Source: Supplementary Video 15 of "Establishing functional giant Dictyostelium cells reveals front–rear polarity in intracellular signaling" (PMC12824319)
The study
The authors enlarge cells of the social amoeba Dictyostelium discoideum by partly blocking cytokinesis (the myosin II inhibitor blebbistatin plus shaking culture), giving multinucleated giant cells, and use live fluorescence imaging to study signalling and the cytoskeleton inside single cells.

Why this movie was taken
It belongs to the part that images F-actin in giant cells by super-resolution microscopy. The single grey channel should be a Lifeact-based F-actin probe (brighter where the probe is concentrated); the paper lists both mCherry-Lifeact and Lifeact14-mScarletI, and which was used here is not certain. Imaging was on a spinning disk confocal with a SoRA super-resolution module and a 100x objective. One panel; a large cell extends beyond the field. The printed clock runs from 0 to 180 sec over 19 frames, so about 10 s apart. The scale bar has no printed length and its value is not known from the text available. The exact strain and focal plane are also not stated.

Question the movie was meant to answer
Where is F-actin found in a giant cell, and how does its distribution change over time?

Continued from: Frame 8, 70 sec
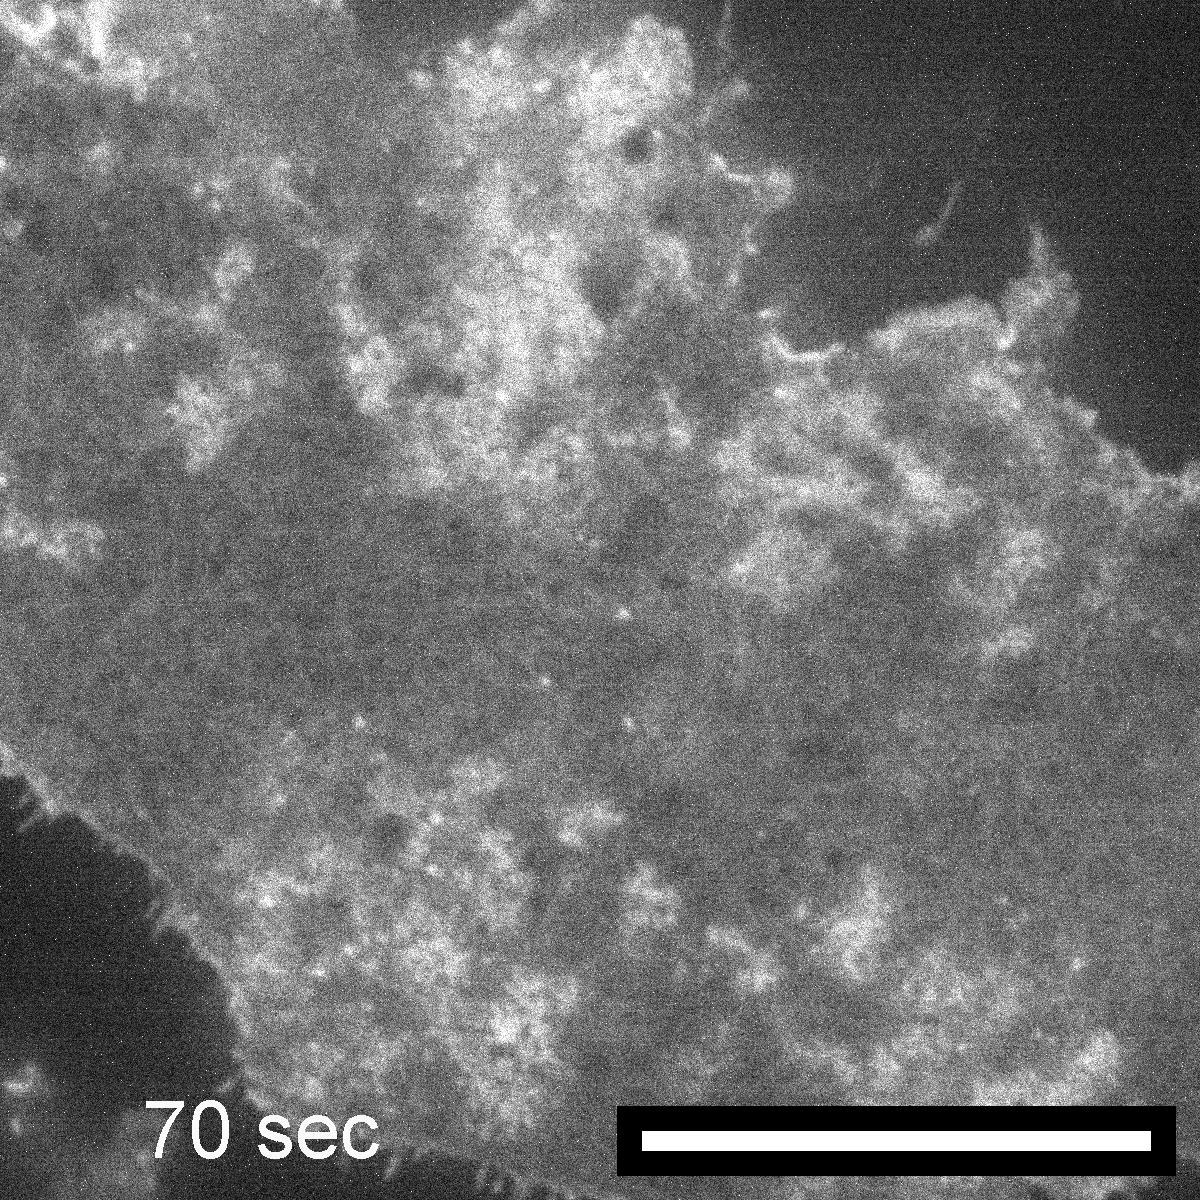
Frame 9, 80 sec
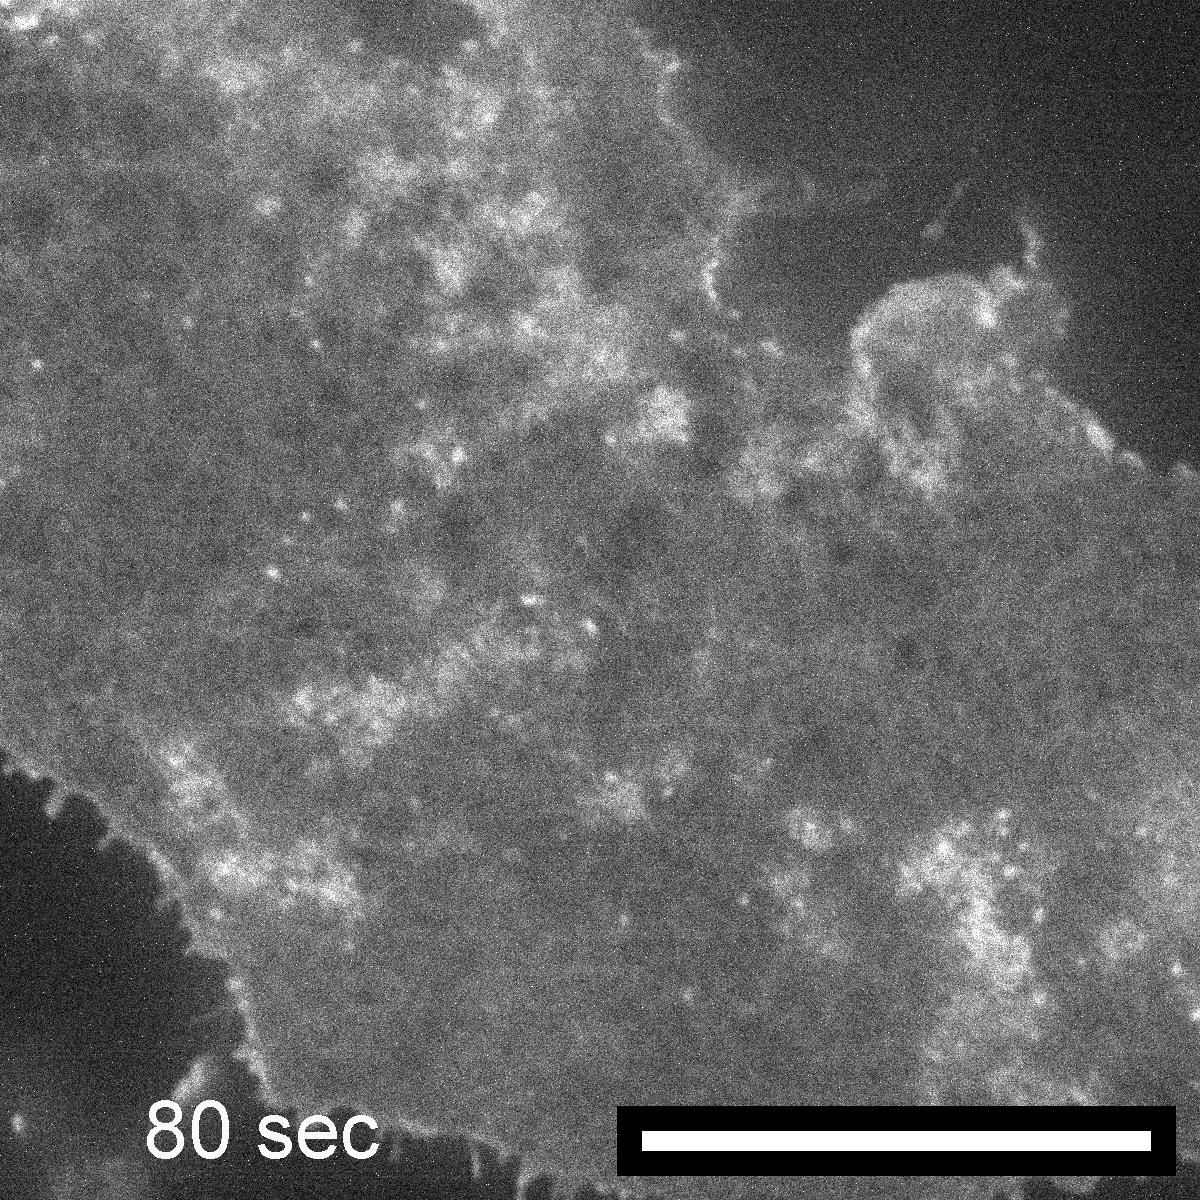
The giant cell is breaking up both of its large ventral domains at once while reigniting actin elsewhere. Beside the bay, the dense meshwork of the bay-lobe domain falls to scattered patches; toward the opposite margin, the newest domain shrinks to a remnant near the edge. The newest domain lasted about 20–30 sec at its centre, but the bay-lobe core had stayed dense for about 40 sec, so delayed inhibition of Arp2/3 assembly and rapid filament turnover do not run on one fixed clock across the cell.

A new band of F-actin now occupies the faint cortex between them. It could be the bay-lobe wave moving farther inward, but faint cortex and scattered foci separate the two, so fresh ignition or spread from the other domain is equally possible; my travelling-wave reading stays unproven. A further compact domain strengthens deeper along the cell body. Puncta reappear in cleared cortex, again fitting competition for actin or nucleators.

At the bay, the F-actin-lined margin bulges into a rounded, bright-rimmed lobe, probably a pseudopod or ruffle, although the meshwork behind it shrinks. Edge assembly can thus persist as the ventral sheet fades. Beside it, the bright bay base disperses into puncta.

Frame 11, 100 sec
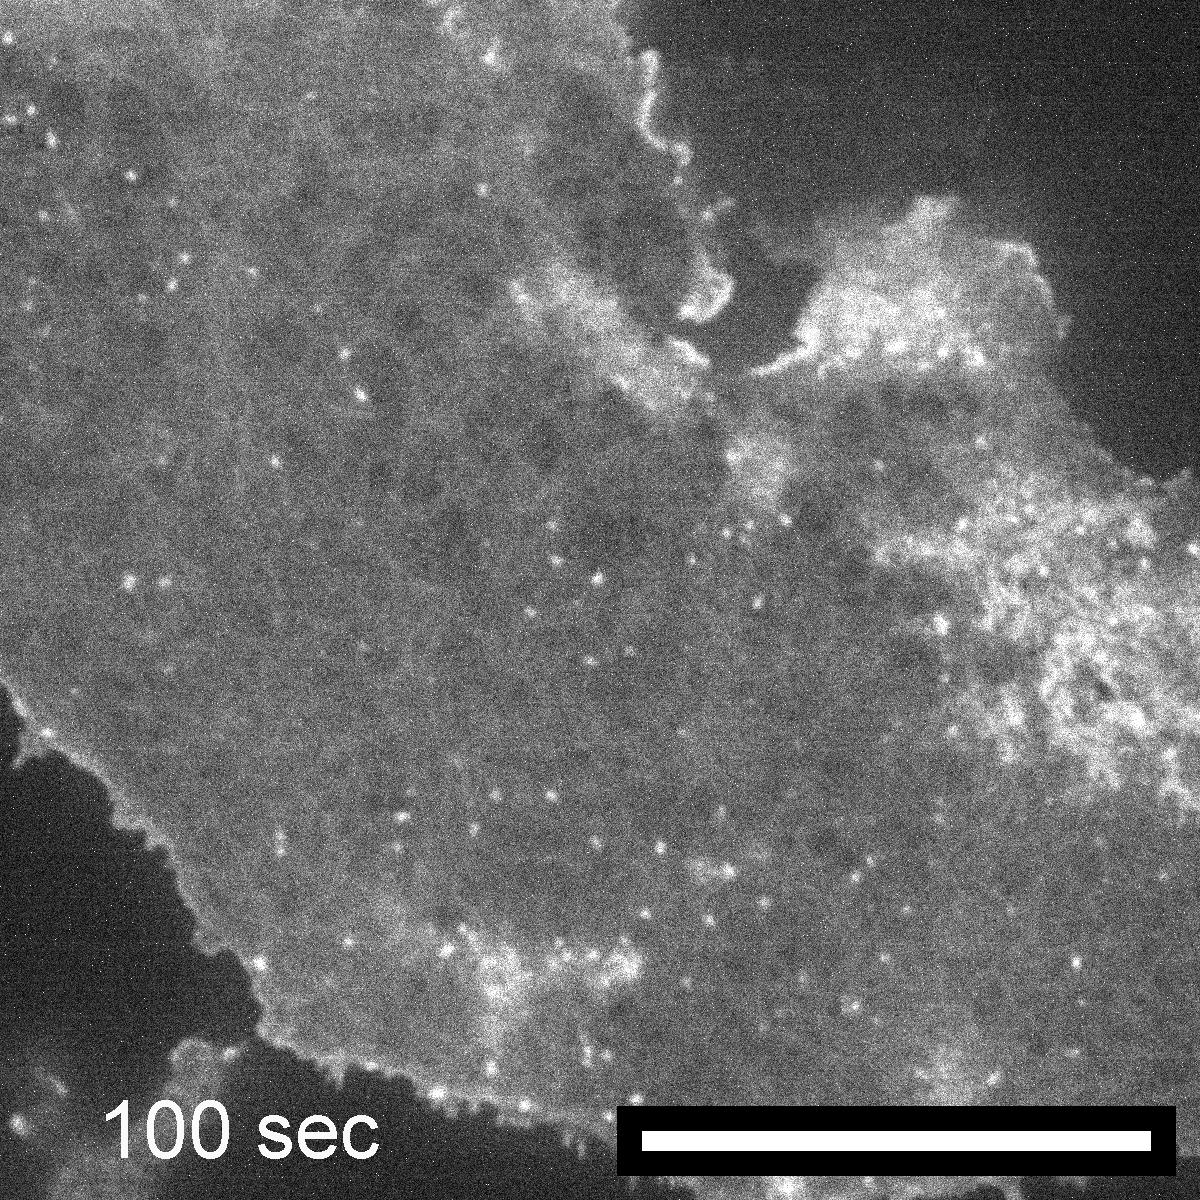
The giant cell has let actin activity die down across most of one half of its ventral cortex and reignited a dense domain in the other. Scattered foci and patches appear first, by 90 sec, in cortex behind the pseudopod; by 100 sec a lacy meshwork joins them, as expected if Arp2/3 branching amplifies local Ras/PI3K activity. Much of this cortex carried the rounded domain until 60 sec and was clear at 70–80 sec, so it could fire again after roughly 20–30 sec. Entry of a wave from beyond the field could also contribute. A smaller patch likewise reappears near the opposite margin, where meshwork stood at 50–70 sec. Repeat firing of the same cortex points to a short local refractory period. Meanwhile the central band shifts slightly and vanishes, and the compact domain deeper in the cell body is lost within 10 sec.

The rounded bay lobe spreads outward as its bright rim becomes an F-actin-filled sheet with a sharp inner border, favouring a pseudopod. Curled, F-actin-rich edges now line the bay, perhaps as ruffles. Stretches of the opposite margin draw inward.

Many puncta occupy quiet cortex while the new meshwork is dense, so my competition idea holds locally at most, not as cell-wide depletion.

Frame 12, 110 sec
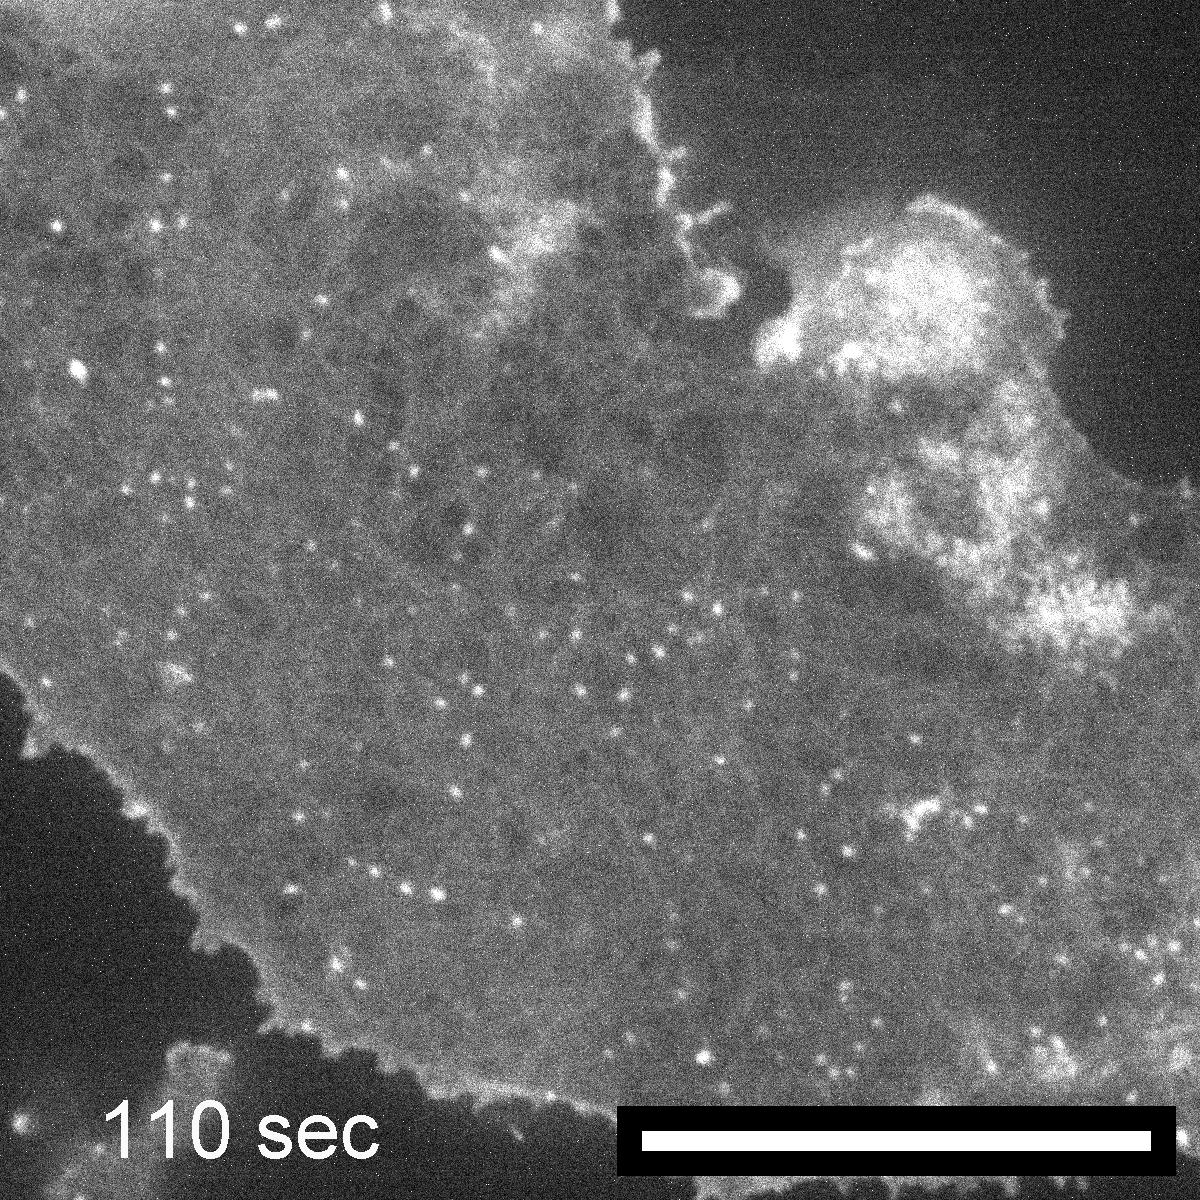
The giant cell is remodelling its newest ventral domain directionally: F-actin clears from the side extending beyond the field, while meshwork ignites in faint cortex nearer the pseudopod. By 110 sec the domain is a narrower band with an F-actin-poor hollow, its new end almost reaching the pseudopod's sheet. This fits excitable Arp2/3 assembly spreading into recovered cortex while older regions enter inhibition, although some of the new meshwork could be separate ignition.

In the pseudopod, F-actin becomes denser and the outer margin rounds and advances modestly. A fainter strip separates the dense core from the bright rim, so edge and ventral actin are probably distinct assemblies. At the bay, the base fills in beside a bright actin knob, and the adjacent inland band disperses as a weaker patch appears farther inward.

The small domain near the opposite margin disappears, and many puncta dot quiet cortex there and elsewhere. That margin retreats slightly in places, again consistent with protrusion on one side and retraction on the other.

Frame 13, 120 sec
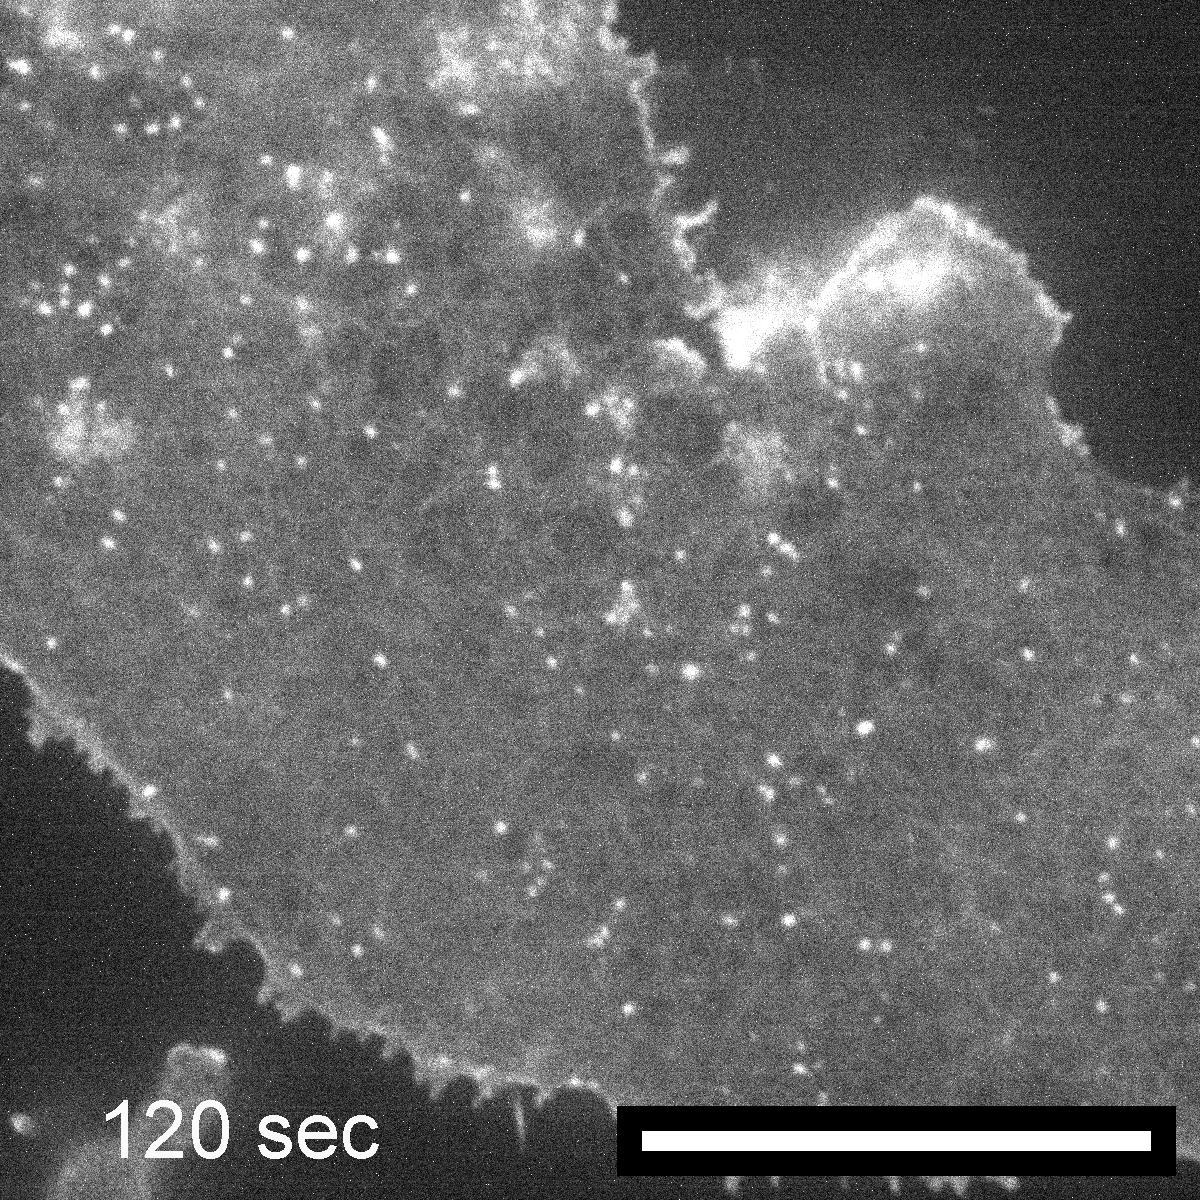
The giant cell has shut down the ventral domain behind the pseudopod: within 10 sec the band and its hollow give way to faint cortex with a few puncta. It lasted about 20 sec, like several earlier domains. The whole remaining band disappears rather than moving on, so the directional spread I described at 110 sec did not continue, probably because inhibition caught up throughout.

The pseudopod also loses the inner part of its dense F-actin, keeping a patch near its tip and a sharp rim; the outer margin barely moves. Edge actin again outlasts ventral actin. Beside it, intense F-actin fills the notch at the bay base, and its hazy outline suggests a ruffle or fold rising above the plane, possibly a macropinocytic cup.

Across the cell from the pseudopod, puncta become more numerous and gather with small, diffuse patches. They resemble the foci that preceded earlier domains, and freed actin or nucleators could be feeding them, though a focus change could sharpen puncta too. The opposite margin stays spiky and keeps drawing inward in places, so retraction there continues whether or not ventral domains are active.

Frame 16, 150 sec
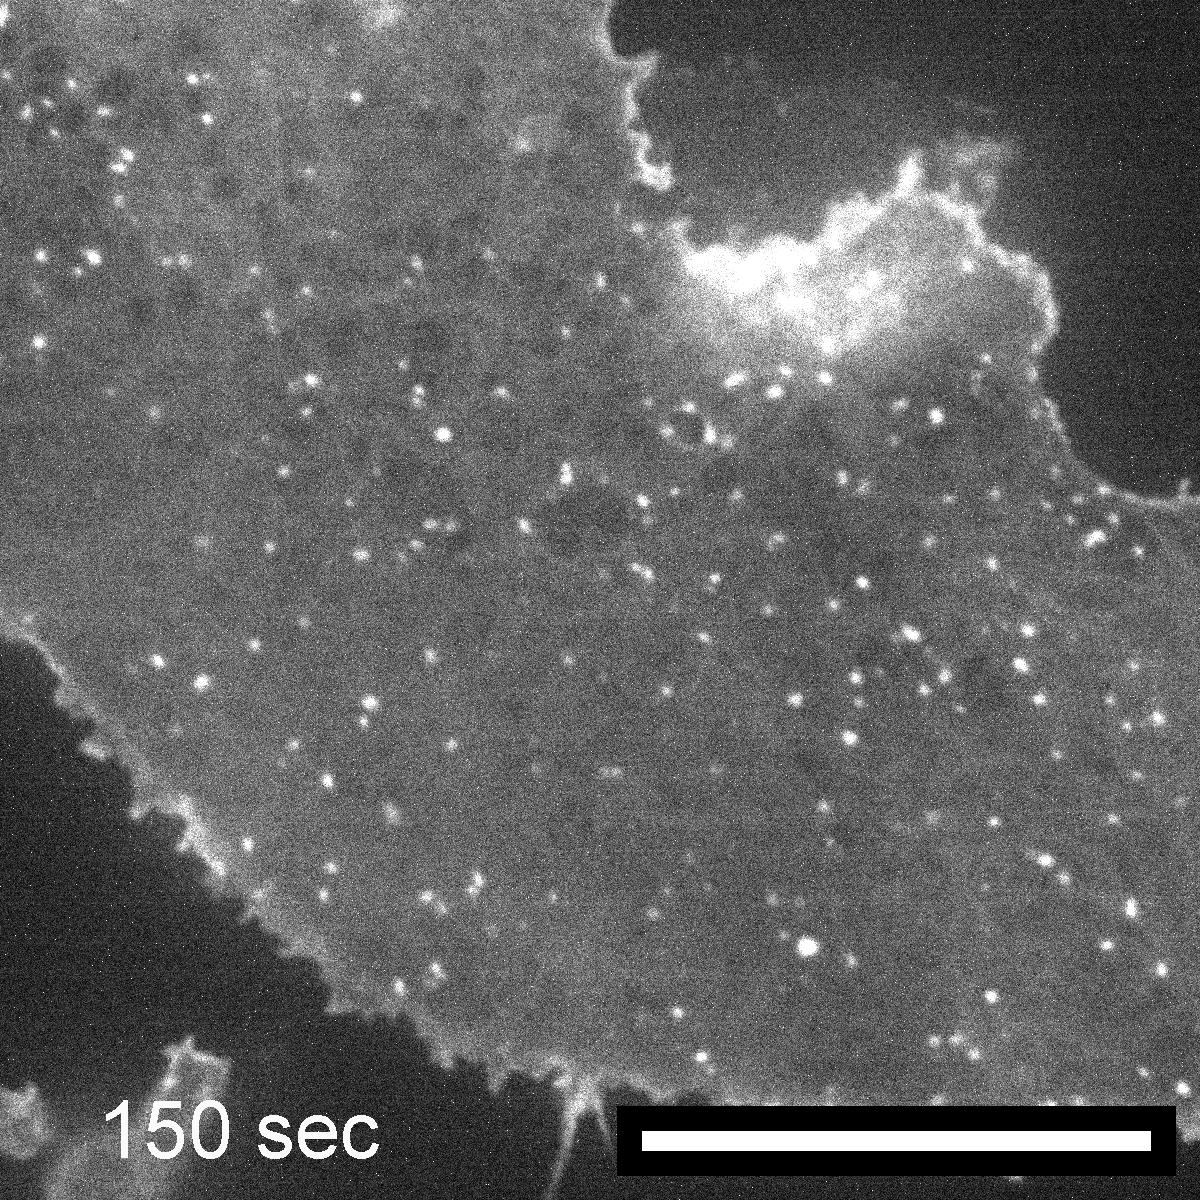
The giant cell has let ventral actin activity fade across most of its cortex while concentrating F-actin at the bay base and pseudopod. By 130 sec the diffuse patches across the cell have vanished, so the foci I suggested might precede a domain did not grow into one. A domain at the edge of the field also appears and is gone within 10 sec.

Beside the bay, dense F-actin spreads through the pseudopod's inner half and by 140 sec sends lacy clusters inland. By 150 sec these shrink to separate puncta, as if Arp2/3 assembly ignited but failed to propagate into surrounding cortex, perhaps because it was still refractory. The margin stays intense and becomes ragged, with a hazy fold beyond the pseudopod tip, probably a ruffle; net advance is small.

The opposite margin draws inward while a forked spike lengthens, favouring an adherent retraction fibre. Puncta remain abundant but rarely traceable between frames, so they turn over or move independently of the large domains.

